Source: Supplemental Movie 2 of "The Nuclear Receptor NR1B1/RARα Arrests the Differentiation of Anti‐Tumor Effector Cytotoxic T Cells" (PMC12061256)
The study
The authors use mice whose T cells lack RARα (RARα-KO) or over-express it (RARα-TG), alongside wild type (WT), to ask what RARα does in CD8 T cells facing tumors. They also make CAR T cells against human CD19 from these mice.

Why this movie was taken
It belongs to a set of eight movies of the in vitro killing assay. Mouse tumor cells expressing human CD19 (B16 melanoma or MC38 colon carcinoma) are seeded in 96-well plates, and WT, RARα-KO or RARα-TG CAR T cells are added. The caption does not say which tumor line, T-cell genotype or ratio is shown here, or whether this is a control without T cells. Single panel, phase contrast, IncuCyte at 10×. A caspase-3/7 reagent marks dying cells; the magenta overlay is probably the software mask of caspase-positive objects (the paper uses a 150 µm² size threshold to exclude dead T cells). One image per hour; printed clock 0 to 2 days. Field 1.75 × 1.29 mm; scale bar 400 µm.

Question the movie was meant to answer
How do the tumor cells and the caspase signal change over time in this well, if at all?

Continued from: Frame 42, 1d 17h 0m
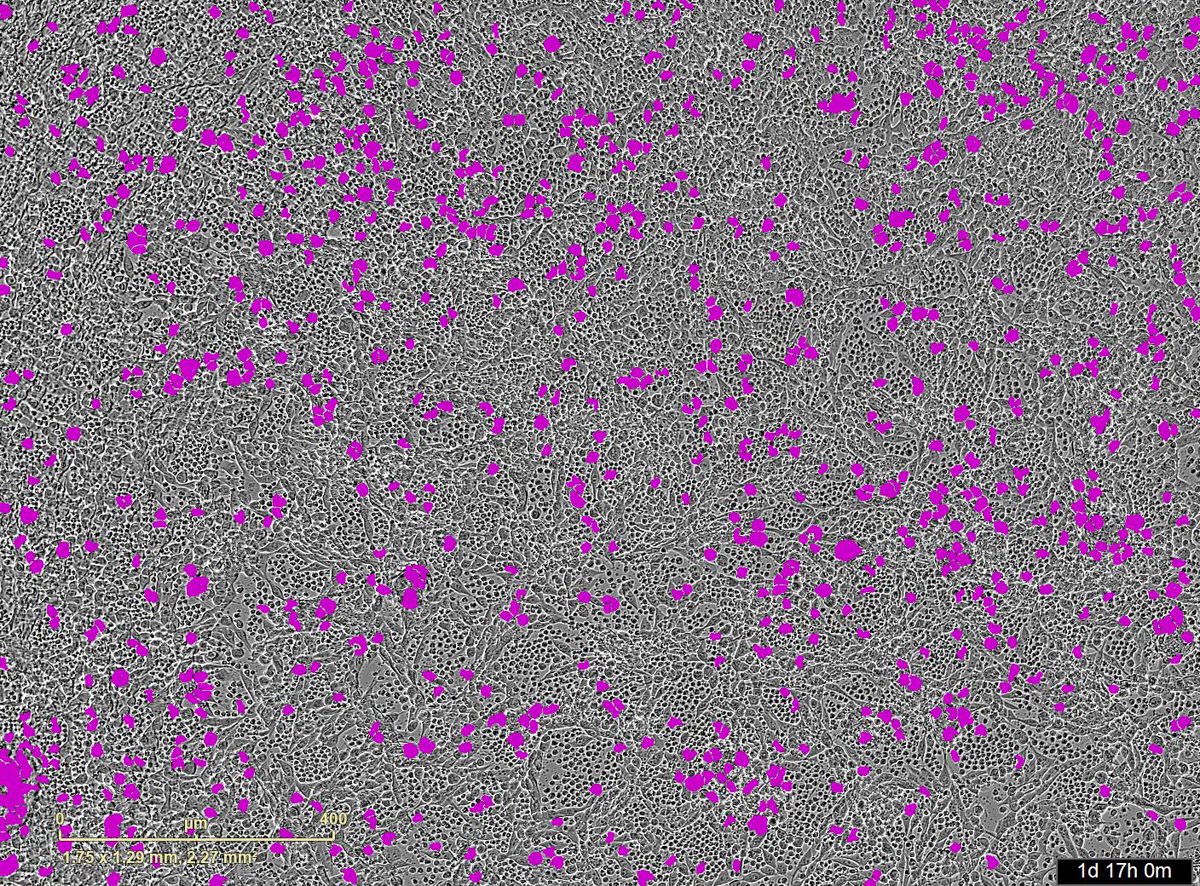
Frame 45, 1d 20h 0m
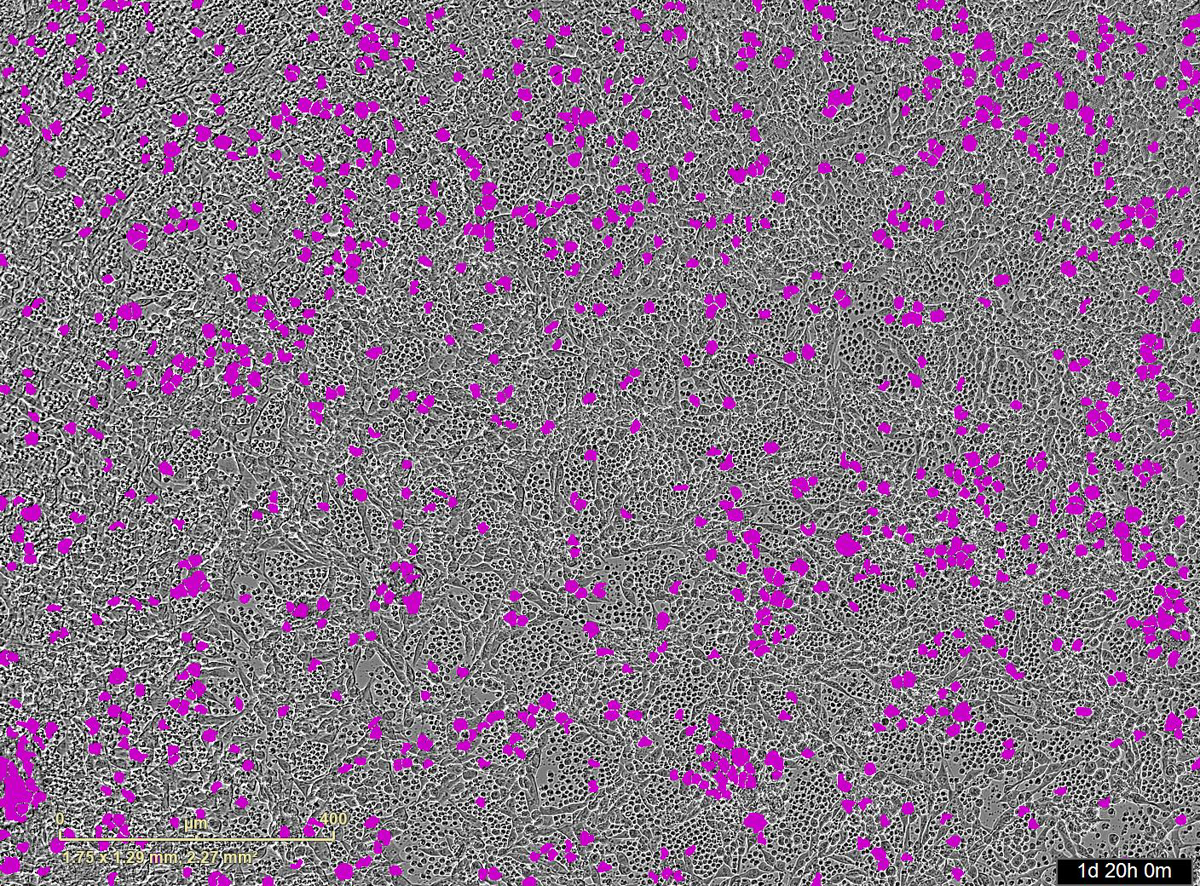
Caspase-driven death keeps climbing slowly, to about 645 positive objects from 600, and part of the gain falls in local groups. Among packed round cells, a loose group tightens into a dense cluster by 43 hours and remains at 44, while another group fills in toward the opposite side. Both stay at fixed sites, so cells there are probably turning positive in place. CAR T cells attacking together could produce this, but so could activated T cells dying in clumps; most marks in these groups are still T-cell-sized.

The living CAR T cells are now largely stationary: islands of round cells keep much the same arrangement from one hour to the next. Crowding or spent medium may have stopped them, since lactic acid and low glucose reduce the motility of cytotoxic T cells in other work (PMC7753121).

The largest body, about 35 µm wide, still holds its place without fragmenting. In contrast, the touching pair of large bodies lasts through 42 hours, then gives way to smaller pieces by 44, as late apoptotic breakup would. Spindle cells still run between the round cells, and bare patches have not clearly widened.

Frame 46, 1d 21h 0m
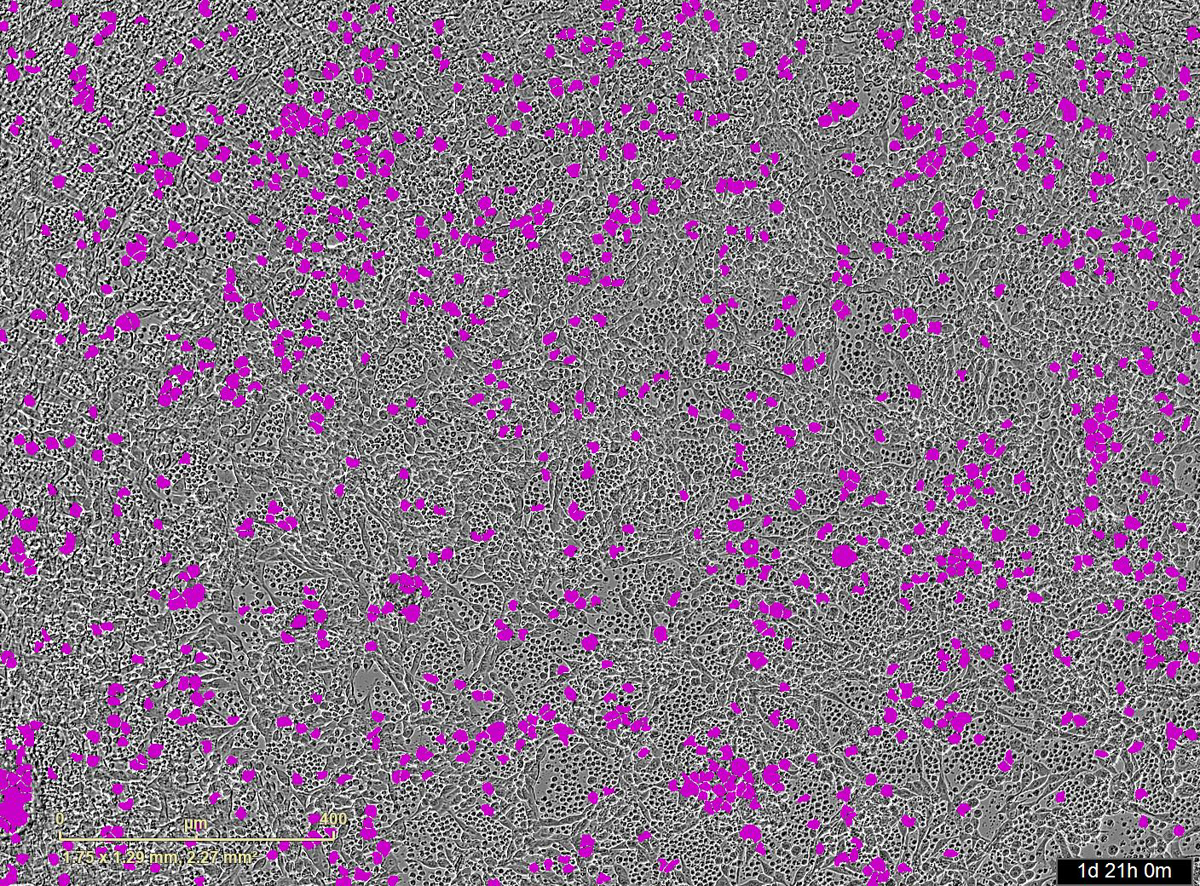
Caspase-driven death stays at roughly 650-660 positive objects, still concentrated in local groups. Near the field edge farthest from the long-standing edge mound, a small knot of marks becomes an elongated cluster about 100 µm long, as a neighbouring group thins. The cluster fills a site that already held positive marks in earlier hours, so cells there turning positive, from CAR T attack or T-cell death, explain it better than corpses being carried in. The dense cluster elsewhere among the packed round cells persists at its own fixed site.

A rounded body about 35-40 µm wide, in place since about 34 hours, now has a chain of small marks beside it, which could be T cells or fragments. Like the other long-lived body of about 35 µm, it has not broken up, which continues to fit a trapped corpse or tight clump.

Spindle cells remain attached between packed round cells, and bare patches are still few and local. Killing is therefore not clearly outpacing tumor survival.

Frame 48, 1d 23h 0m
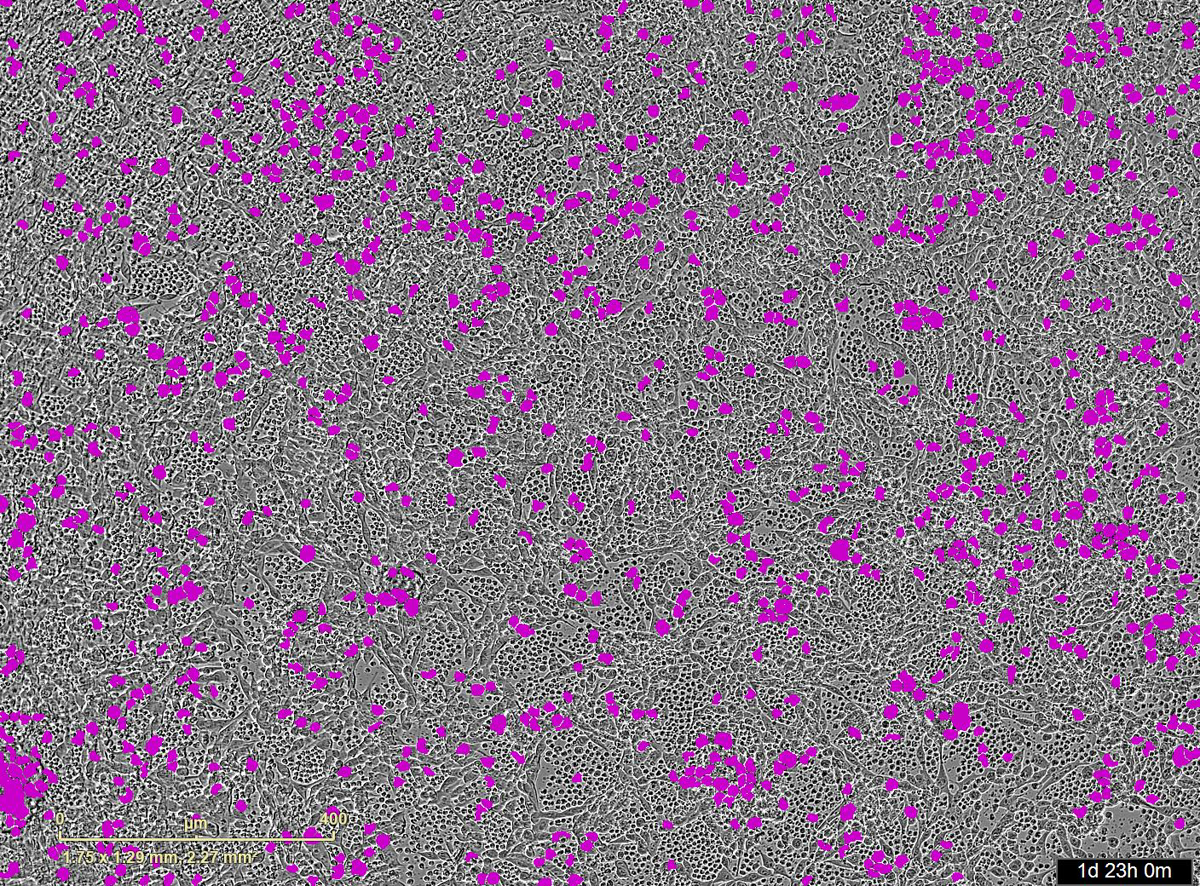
Caspase-driven death barely changes over these two hours, at roughly 630-670 positive objects, while local groups of dying cells brighten and thin. Near the field edge, the elongated cluster loosens as a dense group about 80 µm wide forms some 150-200 µm away. That second group lies where positive marks were already collecting an hour earlier, so both look like fixed sites whose cells gain and lose signal, rather than corpses moving from one to the other. Another small group among packed round cells fills in steadily.

The second rounded body, in place since about 34 hours, has shrunk a little but remains. The long-lived 35 µm body stays round through 46 hours, then becomes less regular by 47, perhaps starting to break up or touching a newly positive neighbour.

Spindle cells still run between the round cells, and bare patches remain local. After nearly two days, sustained caspase activity has not cleared the tumor layer; how much comes from tumor cells remains unresolved.

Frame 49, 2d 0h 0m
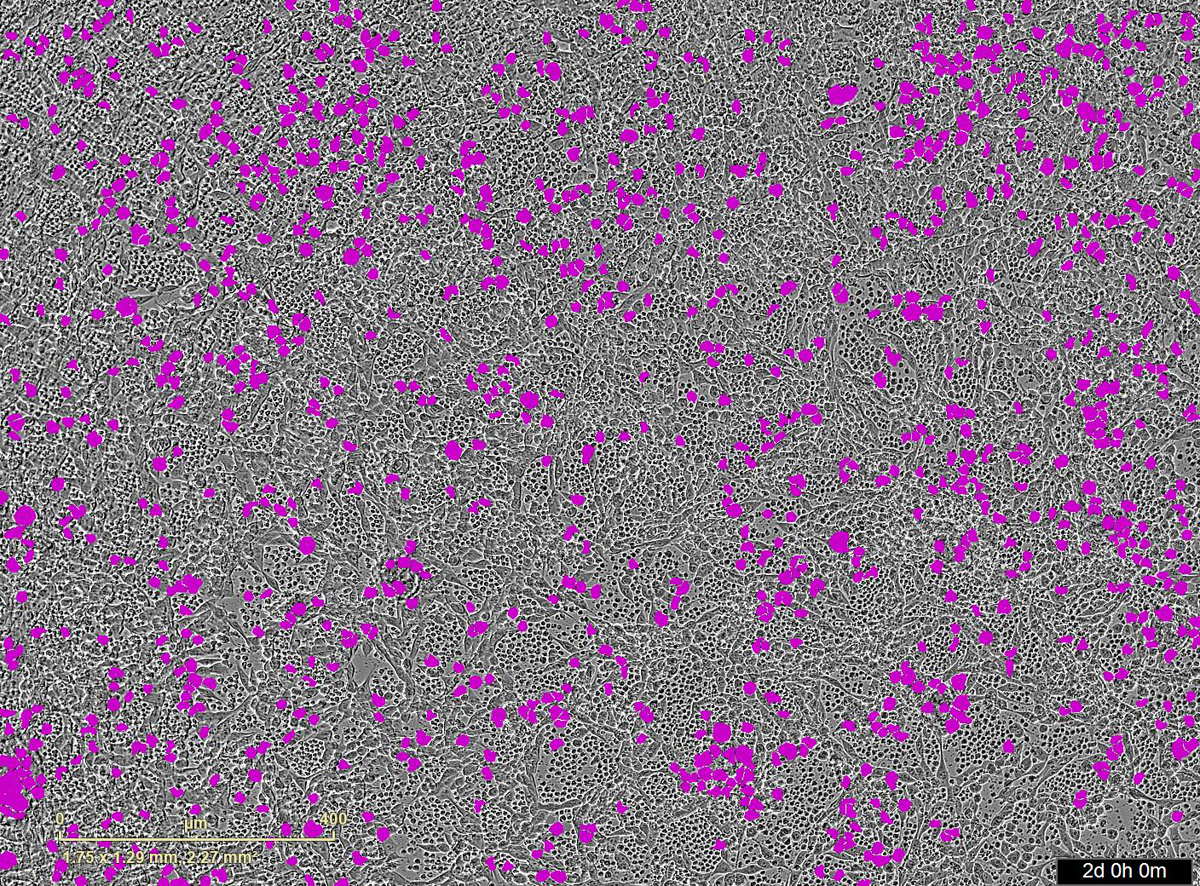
Caspase-driven death ends the two days at its highest level, roughly 670 positive objects covering about 11% of the field, though unchanged in the last hour. The dense group near the field edge has loosened within an hour, while marks about 150-200 µm away fill into a column. That column lies where the elongated cluster stood three hours ago, so the same sites are regaining and losing signal. The cluster among the round cells and the opposite edge mound persist.

The long-lived large body looks compact and round again, so its irregular outline an hour ago was probably not the start of breakup. An elongated patch that has occupied one spot since about 35 hours is now a fuller body about 45 µm wide, more likely a clump than one tumor cell.

Spindle cells still run between packed, nearly motionless round cells, and bare patches remain local. Across the movie, caspase activity rose from none to about 670 objects without clearing the tumor layer. A companion well with no visible T cells stays nearly negative for the first day but has about 270 positive objects by 48 hours, so the early signal is mostly T-cell-dependent and part of the late signal is probably death in an exhausted, crowded culture.

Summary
CAR T cells that recognise CD19 on a tumor cell can release perforin and granzymes, or use Fas ligand, to activate caspases 3 and 7, which switch on the reagent. At 0 h the tumor cells are attached, mostly spindle-shaped and caspase-negative. By 1 h thousands of small round cells, almost certainly added CAR T cells, fill the gaps, and many tumor cells have rounded. Handling probably explains that: a companion well with no visible T cells shows the same rounding, and here spindle shapes are common again by 7 h. Caspase-positive objects rise from 8 at 1 h to 75 at 7 h, 230 at 13 h, 380 at 22 h, 470 at 29 h, 540 at 33 h, 600 at 41 h and 670 at 48 h. The count slows late, partly because neighbouring marks merge; the area they cover keeps rising, from 6% of the field at 26 h to 11% at 48 h. From about 20 h the CAR T cells turn from irregular and mobile to round, packed and, by the second day, nearly motionless. Spindle cells persist throughout; tumor growth and spreading probably offset losses.

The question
The movie answers this partly. Caspase activity goes from none (0 h) to scattered (7 h), widespread (22 h) and then keeps rising slowly to 48 h. The tumor layer is not visibly cleared: at 22, 33, 41 and 48 h spindle cells still run between packed round cells, and bare patches stay small and local. The well without visible T cells has only about 20 positive objects at 24 h but about 270 at 48 h, so the first-day signal is mostly T-cell-dependent, while part of the second-day signal is probably background death in a crowded culture. The movie does not show how much of the signal comes from tumor cells, because dying T cells may contribute despite the size cutoff. The counts are snapshots rather than cumulative deaths. Without genotype or ratio, any RARα effect remains unknown.

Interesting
1. CAR T cells stop moving. Islands of round cells share almost no arrangement from hour to hour until about 19 h, then become steadily more fixed through 48 h. The well without visible T cells also becomes more static after about 20 h, so crowding or spent medium is a likelier cause than anything specific to killing; lactic acid and low glucose reduce cytotoxic T-cell motility elsewhere (PMC7753121). I am confident of the arrest, not its cause. Refreshing the medium at 18 h, with labelled T cells, would test it.

2. Dying bodies differ in lifetime. One about 35 µm wide holds its place from 33 to 48 h, and at least two other large bodies do so from about 34-35 h, whereas others fragment within hours. A dark clump visible from about 5 h first fills with signal at 26 h and outlasts its brightest phase. Long-lived bodies may be trapped corpses or tight clumps; hourly frames could hide replacement. Faster imaging with nuclear and membrane-integrity dyes would distinguish these.

3. Late deaths gather at fixed sites. A mound at one edge, a cluster among the round cells and a column near the opposite edge fill over 10-20 h, brightening and thinning in place rather than moving. Repeated CAR T attack, T-cell death or poor survival in crowded aggregates could each do this. The pattern is clear; the cause is a guess. Separately labelled T and tumor cells would test it.

